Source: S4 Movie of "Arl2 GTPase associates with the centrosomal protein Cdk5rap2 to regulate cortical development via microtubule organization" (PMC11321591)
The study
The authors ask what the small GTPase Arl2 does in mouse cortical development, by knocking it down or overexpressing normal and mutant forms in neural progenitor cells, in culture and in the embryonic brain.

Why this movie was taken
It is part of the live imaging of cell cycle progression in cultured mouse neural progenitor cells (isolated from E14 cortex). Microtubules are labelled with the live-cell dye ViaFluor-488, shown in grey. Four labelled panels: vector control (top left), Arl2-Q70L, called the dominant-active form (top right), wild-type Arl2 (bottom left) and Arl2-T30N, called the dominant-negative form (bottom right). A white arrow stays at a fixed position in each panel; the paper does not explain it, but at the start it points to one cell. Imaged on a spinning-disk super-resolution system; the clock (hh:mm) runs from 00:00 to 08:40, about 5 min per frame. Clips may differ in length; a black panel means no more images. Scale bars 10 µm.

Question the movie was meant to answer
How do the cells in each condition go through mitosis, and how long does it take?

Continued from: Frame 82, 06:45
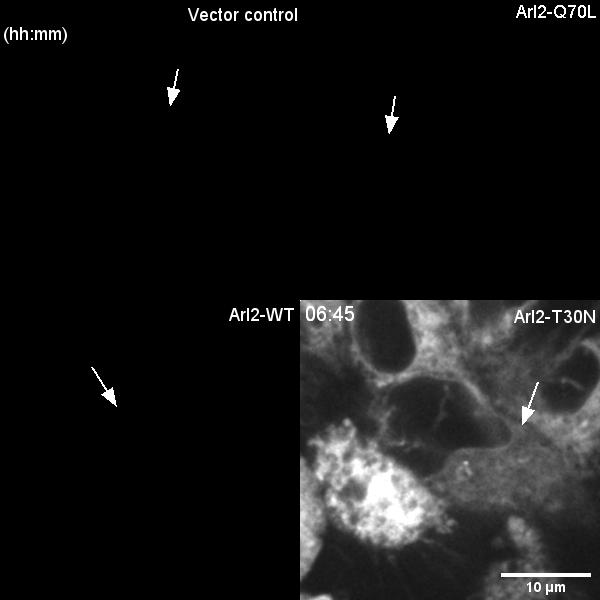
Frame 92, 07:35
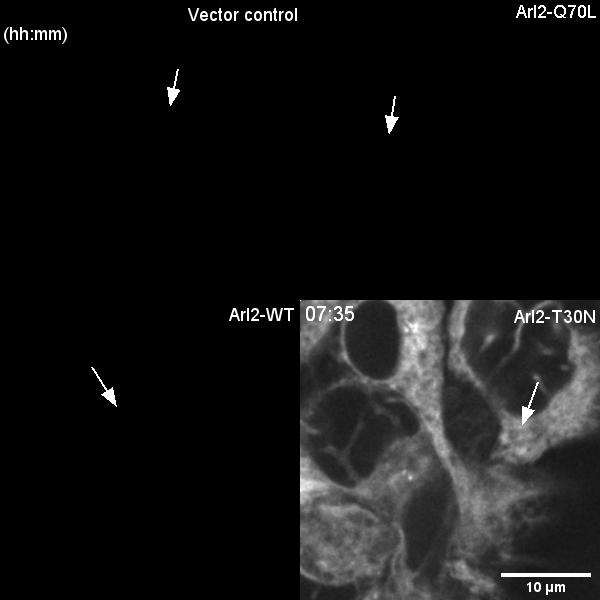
The T30N progenitor stays in its post-slippage, interphase-like state: it remains undivided, and its nucleus is still subdivided. Between 06:55 and 07:10 the nucleus changes from angular to rounder, ending about 13 µm across, and by 07:25 labelled septa again separate distinct lobes. My suggestion that swelling was eliminating these partitions was therefore too strong. The septa are probably cytoplasm in deep envelope folds or between separate nuclei, as expected when envelopes reform around scattered chromosomes. Two small foci beside the nucleus at 07:35 resemble the close foci of 06:40-06:45, which makes retained centrosomes more likely than passing spots, but still no strong aster surrounds them.

The vacuolated neighbour breaks into round bodies by 06:55 and is gone from the slice by 07:00, which supports death or detachment rather than mitosis. The upper neighbour's microtubule-rich process flanks the T30N nucleus, disappears by 07:10 and is back by 07:35, through regrowth or focus. The fixed arrow now points at another interphase cell, whose large folded nucleus has moved into view.

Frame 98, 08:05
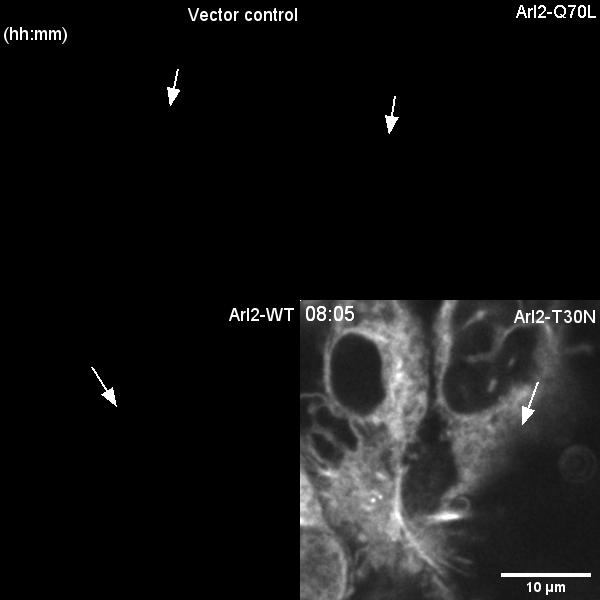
The T30N progenitor remains undivided in its interphase-like state, but its nucleus now looks more fragmented. Labelled partitions become prominent by 07:55, and by 08:05 several separate voids, mostly 2-4 µm across, stand in labelled cytoplasm. This favours multiple nuclei or very deep lobes, as expected if envelopes reformed around scattered chromosomes after slippage. The inner border of the nuclear area also moves about 7 µm toward the edge of the imaged field between 07:35 and 08:05, while the upper neighbour's nucleus moves only about 2 µm. The nucleus is therefore shrinking or leaving the view, and its outer part can no longer be seen, so new fragmentation is not proven.

The two or three close foci beside the nucleus stay visible at 07:40, blur at 07:45 and are clear again through 08:05, strengthening the idea of retained centrosomes. The surrounding meshwork still lacks an aster, so nucleation or tubulin supply may remain weak, though without a centrosome marker this is a guess.

By 08:05 long microtubules splay from the lower end of a narrow process beside this cell, with a bright bundle nearby, probably in extending or retracting protrusions. The neighbour near the arrow keeps its folded nucleus throughout, while its cytoplasm draws back from the open side; it shows no mitotic entry.

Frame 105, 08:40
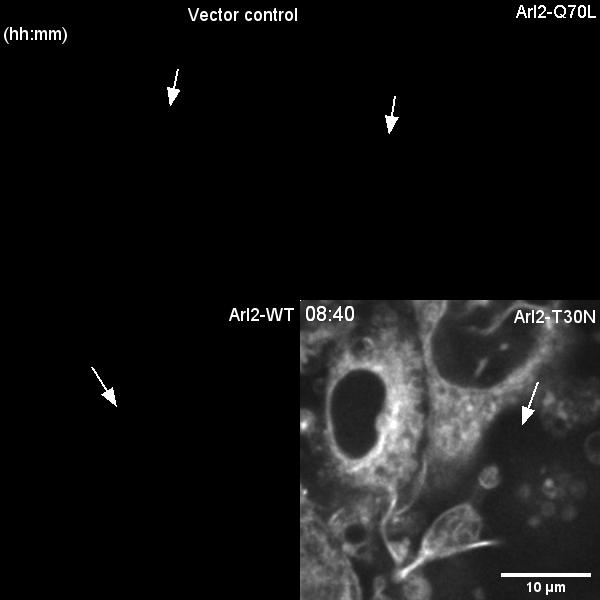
The T30N progenitor probably dies or detaches about three hours after slipping out of mitosis, without ever dividing. At 08:10 it is still a mottled mass with irregular dark patches, but by 08:15-08:20 no coherent nucleus or cell body remains. Small rings and granular bodies occupy its place through 08:40, while the two upper neighbours stay largely intact, so focus drift alone is an unlikely explanation. Its nucleus already lay at the edge of the imaged field, so part of the cell may have left view, but the cytoplasm that remained inside also broke up, which movement alone would not produce. In other cells, a minority die after slippage from a microtubule-poison arrest [PMC2834648]. The earlier loss of the vacuolated neighbour leaves phototoxicity or poor culture health possible, and no death marker is present.

A bright microtubule bundle survives and ends beside a leaf-shaped body about 6 µm across, perhaps a cell fragment or a protrusion of another cell; it is neither a spindle nor clearly a midbody.

The left upper neighbour's nucleus descends about 4 µm and becomes indented beside dense perinuclear microtubules, while the right one keeps its folds. Both stay in interphase. This one T30N cell therefore shows prolonged mitosis and failed division, but not how often death follows.

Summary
Dividing neural progenitors dismantle their interphase microtubules, build a bipolar spindle and then restore the array in two daughters. Arl2 is known elsewhere to help supply αβ-tubulin dimers [PMC4574351]. All four arrowed cells began with an intact nucleus that excluded microtubules. The control had facing asters by 00:15 and two daughters at 01:00, with a midbody by 01:05. Q70L had bundles in its nuclear area by 00:05, showed spindle fibres in nearly every later image (not at 00:15) and had a furrow and central bundle by 01:05. The wild-type cell lost its envelope by 00:20 and had a bridge between daughters by 00:45.

The T30N cell formed two opposed asters at 00:45 and lost its nucleus by 00:50, but the asters faded instead of building a spindle. Apart from a weak fan at 00:50, it stayed round and faint, with no visible poles or furrow, until at least 04:55. By 05:20 it had flattened around a lobed nucleus, probably by mitotic slippage after a checkpoint arrest. Its fibrous array recovered only weakly. By 08:15–08:20 no coherent cell remained, probably through death or detachment, though it lay partly beyond the field's edge.

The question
The movie answers partly. The three other cells divided: envelope loss to midbody took about 25 min in wild-type (00:20–00:45), roughly an hour in Q70L (00:05–01:05) and about 50 min in the control (00:15–01:05). T30N remained mitotic for over 4 h (00:50 to 04:55–05:20) and left without visible division; 00:45, 01:35, 02:50 and 05:40 show this best. The T30N difference is large. The smaller differences, including the short wild-type time, are within what single cells might vary. In other work Q70L expression caused loss of the spindle and M-phase arrest [PMC9818799], so this Q70L cell's division suggests that its effect depends on dose or cell type. One cell per condition, one optical slice, no DNA marker and focus losses leave metaphase timing, checkpoint activity and the frequency of arrest or death unresolved.

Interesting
1. T30N separated two asters, then lost them when the envelope opened, yet regained fine fibres after exit (05:20–06:45). Centrosome separation therefore probably worked, and sustaining spindle microtubules may be the step most sensitive to tubulin supply or nucleation. Moderate confidence, because a spindle can leave a single slice for several images, though hardly for 4 h. Test with centrosome and EB1 imaging in full depth, an expression marker, and regrowth after cold depolymerisation.

2. The T30N nucleus reformed as many lobes or separate nuclei (05:40–08:05), with two or three close foci beside it (06:40–08:05) that may be retained centrosomes. Scattered chromosomes may each have gained an envelope, creating a polyploid cell prone to death. Slippage is likely; the link to death is uncertain because a neighbour, vacuolated since the first frame, also disappeared, so poor culture health or phototoxicity is possible. Test with H2B, lamin, centrin, cyclin B and caspase reporters, checkpoint inhibition and lower light doses.

3. Microtubules filled nuclear dents before envelope breakdown, but T30N's dent lasted about 45 min, and a neighbour's folds reversed without mitosis. Dents may reflect microtubule forces rather than commitment to divide. Moderate confidence; test by dynein inhibition with lamin and cyclin B1 reporters.

